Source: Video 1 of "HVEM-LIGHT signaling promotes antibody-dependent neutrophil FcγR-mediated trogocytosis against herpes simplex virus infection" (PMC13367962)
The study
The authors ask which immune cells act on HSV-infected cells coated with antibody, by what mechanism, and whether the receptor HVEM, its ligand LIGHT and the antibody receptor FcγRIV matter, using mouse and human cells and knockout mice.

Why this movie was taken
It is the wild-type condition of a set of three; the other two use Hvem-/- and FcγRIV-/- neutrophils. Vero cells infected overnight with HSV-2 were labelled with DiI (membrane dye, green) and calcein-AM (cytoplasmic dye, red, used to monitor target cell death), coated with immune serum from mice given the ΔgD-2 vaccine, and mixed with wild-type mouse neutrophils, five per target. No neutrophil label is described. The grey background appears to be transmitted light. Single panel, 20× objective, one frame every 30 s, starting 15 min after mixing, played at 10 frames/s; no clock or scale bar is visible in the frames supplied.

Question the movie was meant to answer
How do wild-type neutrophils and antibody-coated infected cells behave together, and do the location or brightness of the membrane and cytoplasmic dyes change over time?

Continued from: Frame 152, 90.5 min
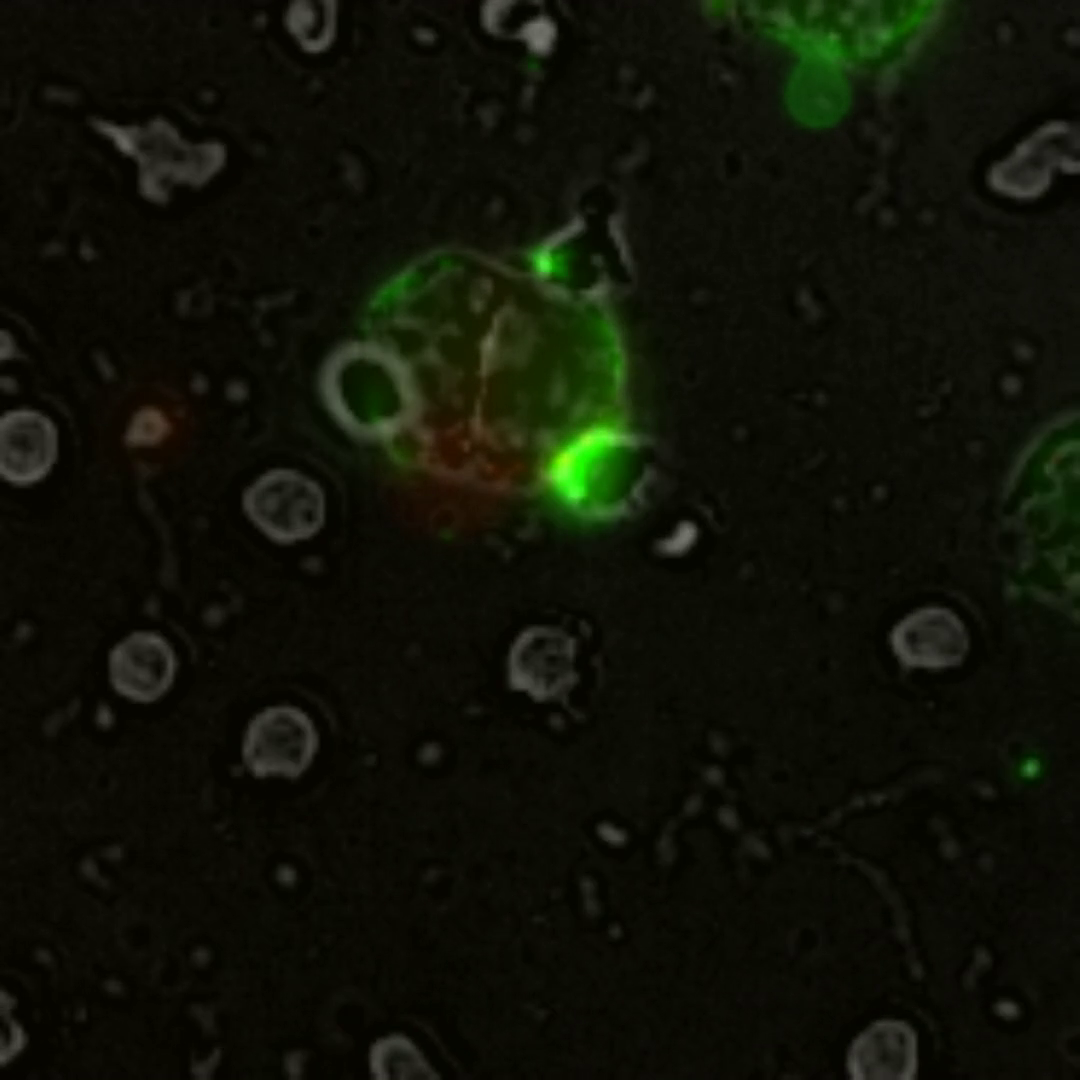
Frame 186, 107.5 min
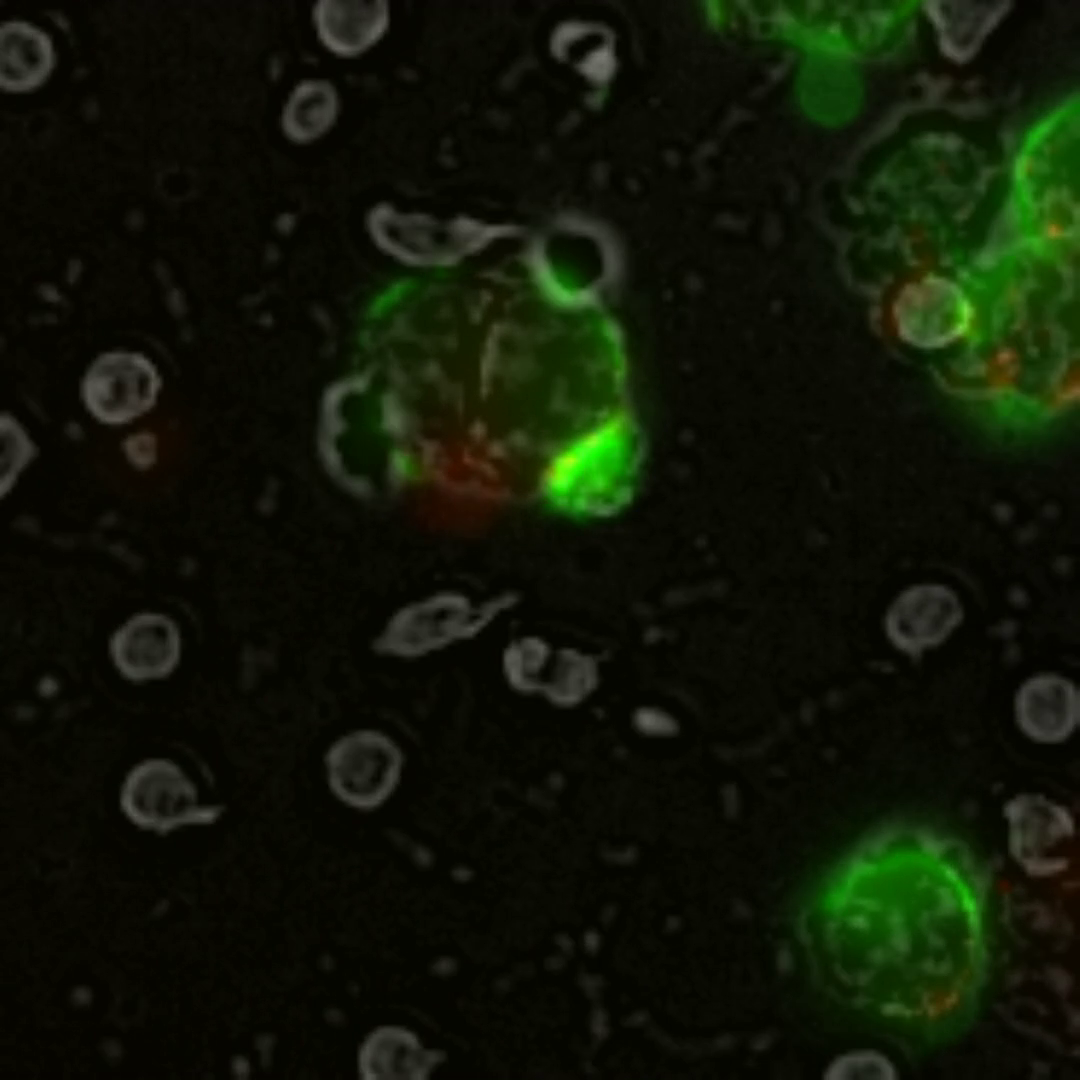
The neutrophils keep their grip on the dead target and go on remodelling around it. In the best trogocytosis candidate, DiI narrows to a wedge with a rounder, weakly dyed body beyond it at 96 min, then covers most of the cell as it flattens against the rim by 107.5 min. This back-and-forth probably reflects the neutrophil changing shape beneath, or around, attached target membrane, so uptake remains possible but unproven without detachment.

The upper neutrophil stretches outward between 96 and 104.5 min, then rounds up against the rim by 107.5 min. Such reversible extension makes the damage suggested earlier less likely, and DiI stays concentrated at its base. The left neutrophil spreads along the rim, and an undyed crawler reaches the top of the target.

A ruptured target cluster, possibly the one that left, moves into view by 102 min. A neutrophil-sized cell at its edge has DiI along its contact side and a calcein crescent outside it by 107.5 min, which could be gripped debris or overlap rather than ingestion.

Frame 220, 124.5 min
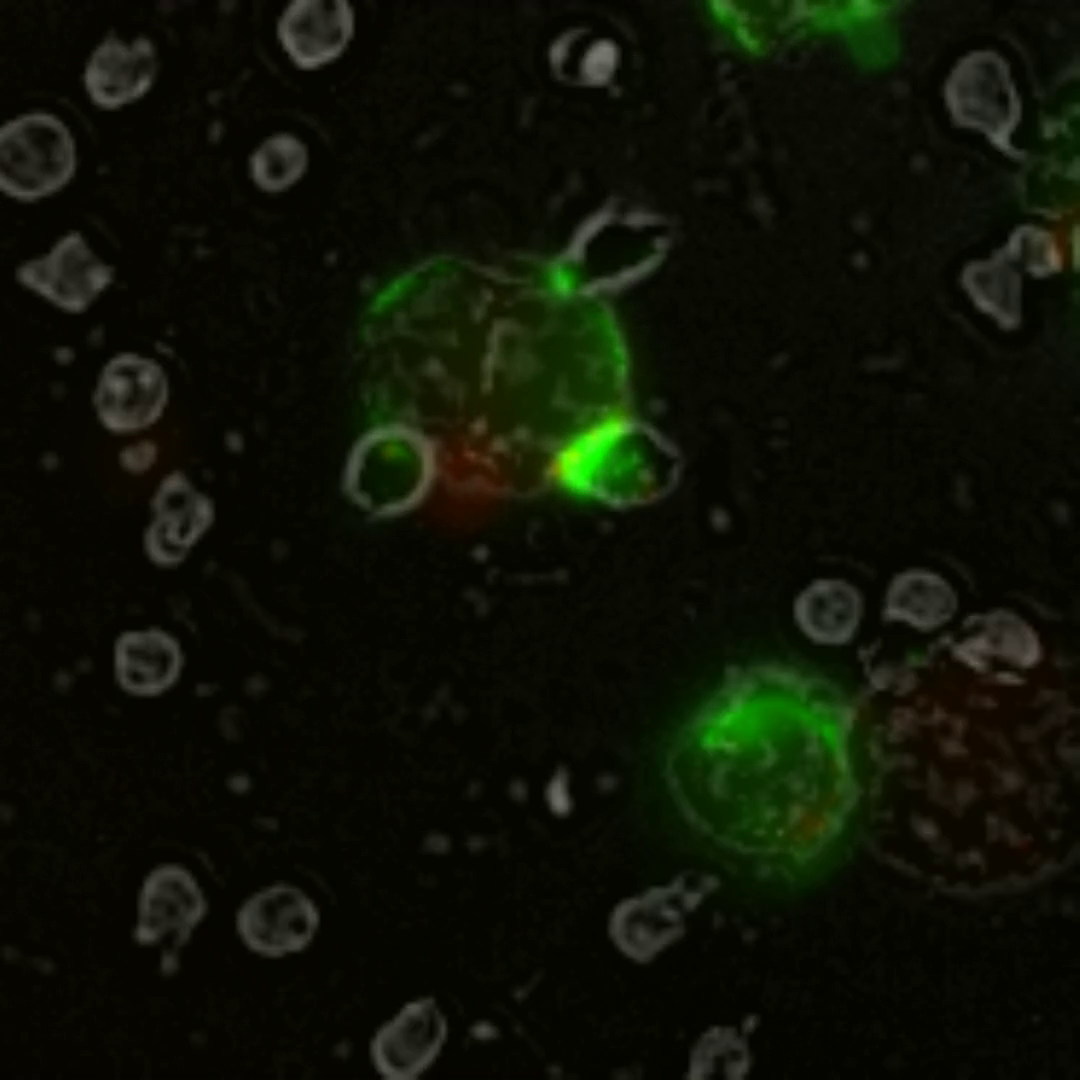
The neutrophils keep a durable grip on the dead target while their bodies stay mobile, and small packets of its dye now appear beyond their contacts. The upper neutrophil stretches outward again by 110.5 min and swings around a compact DiI bead at its base, probably target membrane gathered at an Fcγ receptor-rich contact. Isolated DiI spots lie within its body, clear of the target, at 112.5, 117.5 and 119 min, which fits small bites taken in or held on its surface. The left neutrophil slides along the rim and is round by 119 min; from 120.5 min it contains a DiI patch with a calcein speck, which could be cargo or target beneath it.

The best trogocytosis candidate again shows a bright wedge at the target. By 124.5 min its body beyond the rim contains DiI and a few calcein-tinged specks, which fits bites or adherent debris, but it has not detached. The undyed crawler touches the target and upper neutrophil, then leaves without dye.

At the departing cluster, a calcein spot stays within the neutrophil's outline at 116–121.5 min while others lie outside it and at its contact, so ingestion stays unresolved. Another DiI-rich target shifts back and forth past a stationary round cell, perhaps tugged by neutrophils on its calcein-poor neighbour.

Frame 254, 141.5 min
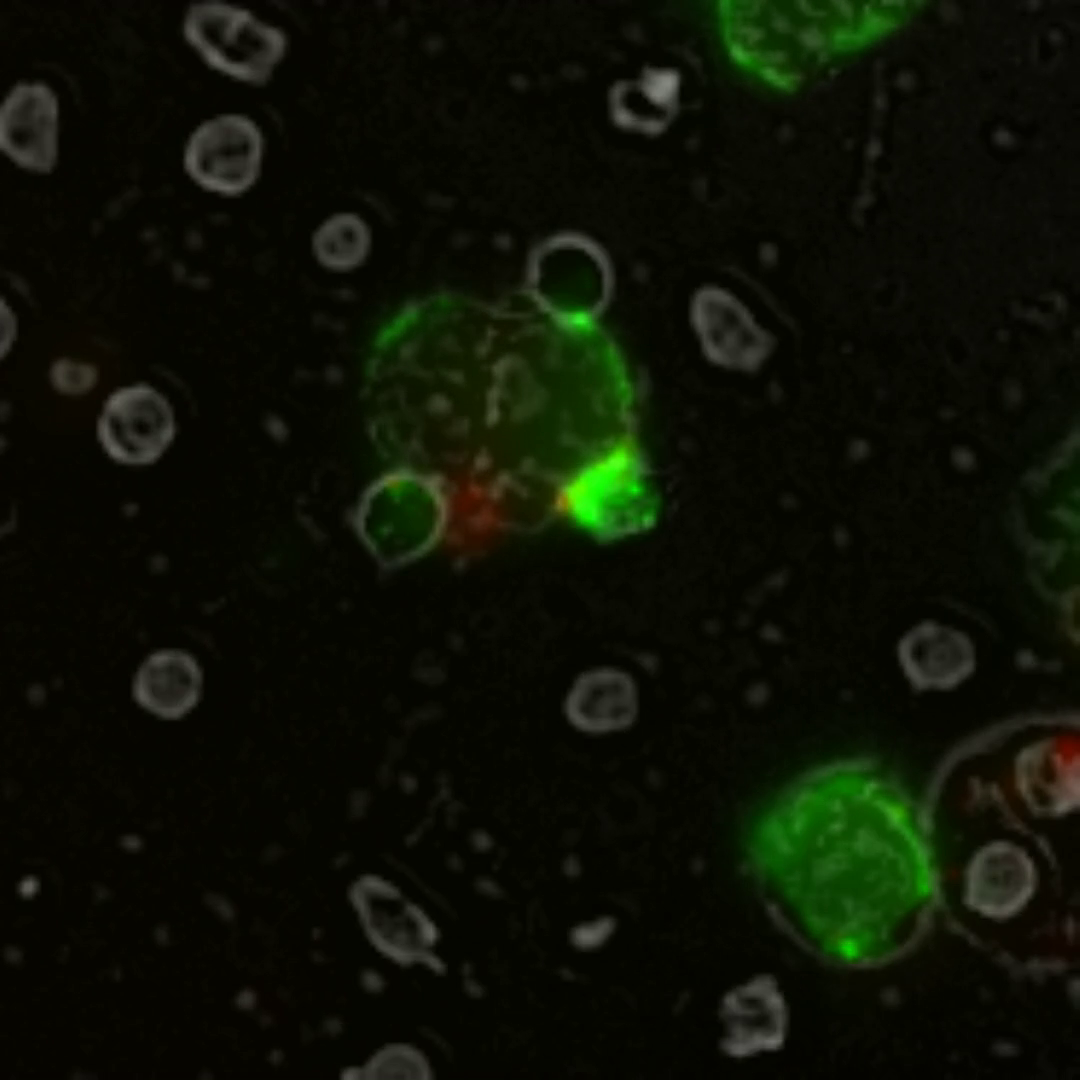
The neutrophils stay anchored to the dead target, and dye spots now show within two of them beyond its rim. In the best trogocytosis candidate, DiI again alternates between a wedge and nearly the whole body, and covers most of the cell by 141.5 min. It stays attached, so wrapped or surface-held membrane still rivals ingestion. The left neutrophil elongates at 129–130 min, carrying a DiI spot in its far end, then rounds up with several DiI spots and a calcein speck. It lies mostly outside the target, so uptake now fits better than overlap. The upper neutrophil rounds on a DiI-bright contact; at 136.5–138 min DiI speckles spread across its body and its grainy texture briefly returns, before its interior darkens again by 141.5 min. Rolling or a change of focus probably alters what is seen, so a dark interior does not exclude cargo.

Between 136 and 138.5 min a DiI-rich target and its calcein-poor neighbour show clear outer outlines, partly separated from their contents. Probably membrane swelled or lifted off dying cytoplasm, though rotation or focus could contribute. Neutrophils overlie the neighbour; one meets a bright calcein patch, but overlap prevents calling it ingestion.

An undyed neutrophil, probably from beside the departing cluster, crawls about one target diameter toward the central target.

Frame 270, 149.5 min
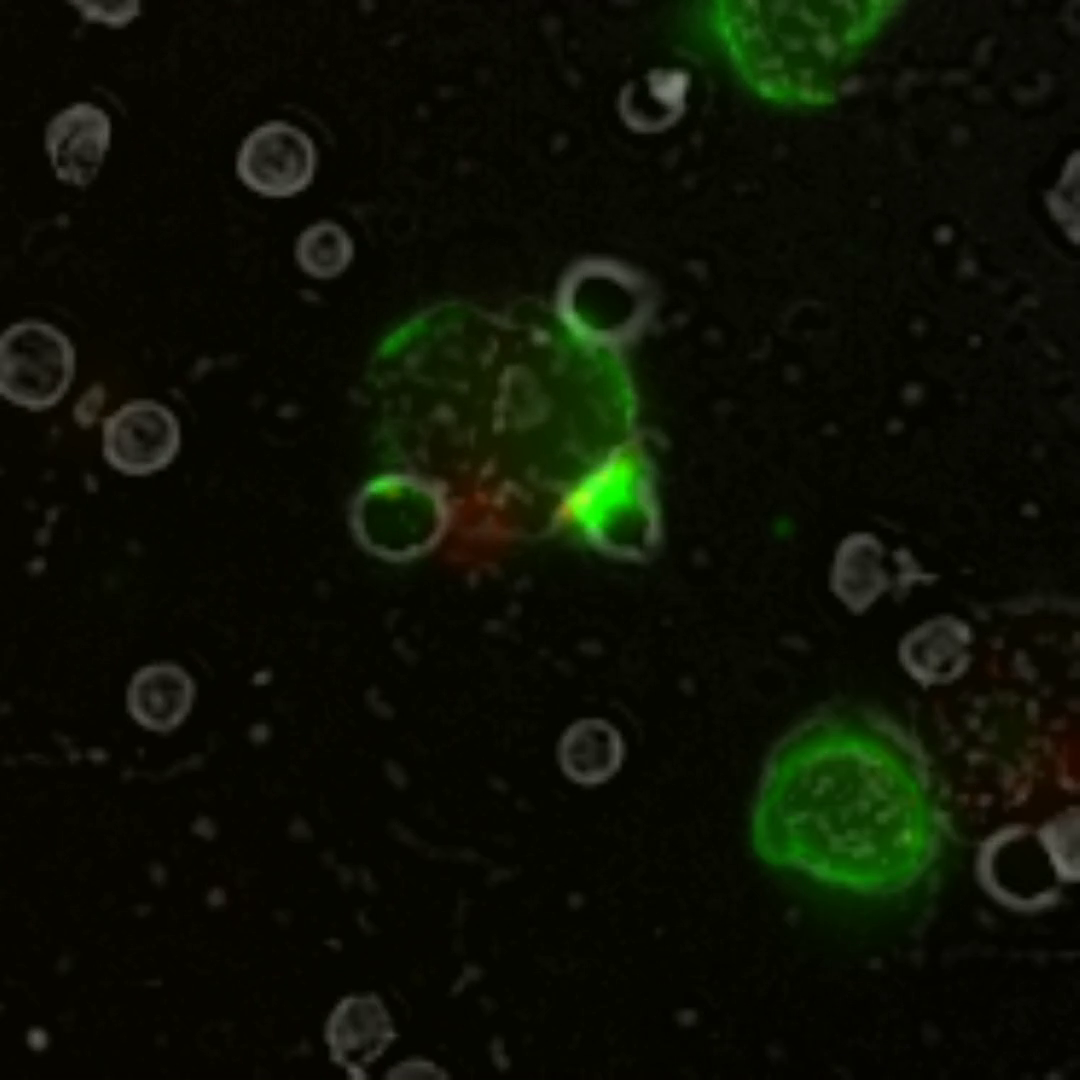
The neutrophils keep remodelling around firm contacts, and DiI stays concentrated where they grip. In the best trogocytosis candidate, DiI withdraws again from most of the cell into a wedge against the target, leaving a dark rounded body inside a clear outline by 149.5 min. That favours membrane held at or over the surface, although partial uptake remains possible. In the left neutrophil, DiI forms a brightening cap with a calcein speck on its target-facing side, while weak DiI spots remain scattered through the body beyond the rim at 143.5–147.5 min. Most of its dye therefore sits at the contact, with a small amount perhaps taken in. The upper neutrophil slides over the rim, points outward at 148 min, then rounds up; its contact bead fades, perhaps spread out or defocused.

The neighbouring target pair shifts abruptly between 148 and 149.5 min while nearby neutrophils barely move, consistent with a local pull or recoil. Its calcein-poor member loses its smooth outer outline and looks granular, probably from collapse of the lifted membrane or rotation. The crawler from last time turns away undyed and migrates about a target diameter toward this pair.

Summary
Serum IgG marks HSV-2-infected Vero cells for neutrophils; antibodies raised by the ΔgD-2 vaccine are known to engage Fcγ receptors and direct killing [PMC9888390]. From 15 to 36 min, neutrophils settled, crawled and touched the calcein-filled central target without lasting attachment. At 36.5–37 min one pressed onto its rim, and by 37.5 min the target had been drawn about a third of its diameter toward that cell. Calcein remained until 38.5 min and was mostly gone by 39 min, so the plasma membrane ruptured abruptly, with DiI brightest where that neutrophil lay. By 41 min a DiI-rich, neutrophil-sized body, probably the same cell, emerged from this patch and stretched the membrane; a second neutrophil had joined by 43.5 min and a third by 55 min. All three stayed linked to the target while changing shape, and the target was repeatedly turned or pulled. The second repeatedly stretched clear on a thin strand (75–77.5 and 81.5 min) with faint DiI. DiI in the brightest neutrophil shifted between a contact wedge and most of its outline, ending as a wedge at 149.5 min. Other targets arrived already leaky.

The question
The movie answers this partly. Wild-type neutrophils move from brief probing to durable attachment, and the dyes separate in time: calcein is lost within 30 s (38.5–39 min), whereas DiI stays on the target and concentrates at neutrophil contacts. Transfer is likely but mostly small: besides the brightest cell, the other two show DiI spots beyond the target's rim (112.5–119 and 127.5–147.5 min). No strongly labelled neutrophil detached, so surface-held membrane is not excluded. Close contact 2.5 min before rupture fits antibody-dependent killing, but only one target made the transition, and DiI gain is visible only from rupture onward. In other work, antibody-directed trogocytosis can cause lytic death, yet was not sufficient alone for strong killing of T cells [PMC9252436]. In the single companion fields, one of two central calcein-filled targets lost its calcein abruptly with Hvem-/- neutrophils (118–118.5 min), and neither of two did with FcγRIV-/- neutrophils. One Hvem-/- neutrophil left a target at about 122 min and stayed DiI-labelled to the end, so real transfer does not strictly need HVEM. The order fits FcγRIV dependence, but one field each cannot establish it, and a no-antibody control is missing.

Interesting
First, the target was pulled about 1.5 min before it ruptured (37.5 to 39 min). Traction may help break a membrane weakened by infection. The order is clear; causation is a low-confidence guess. Traction-force imaging, myosin inhibition and many targets with a rupture dye would test it.

Second, target-bound neutrophils often turned from grainy to dark-centred with bright outlines, the upper one within 30 s at 84 min. It became grainy again briefly at 137 min and kept changing shape, so a change of height or focus is likelier than degranulation or death. Confidence is moderate. A viability dye, surface CD63 and z-stacks would test this.

Third, free neutrophils were round in only about a third of sightings at 24–50 min but nearly two-thirds at 137–150 min. Activating signals may have faded, or the cells tired or suffered light damage. The companion neutrophils were mostly round already, at 60–80% early on, so early ragged crawling may mark the wild-type field or just this preparation. Confidence is moderate for the trend, low for the cause. Tracking under reduced light, with late addition of chemoattractant, would test this.

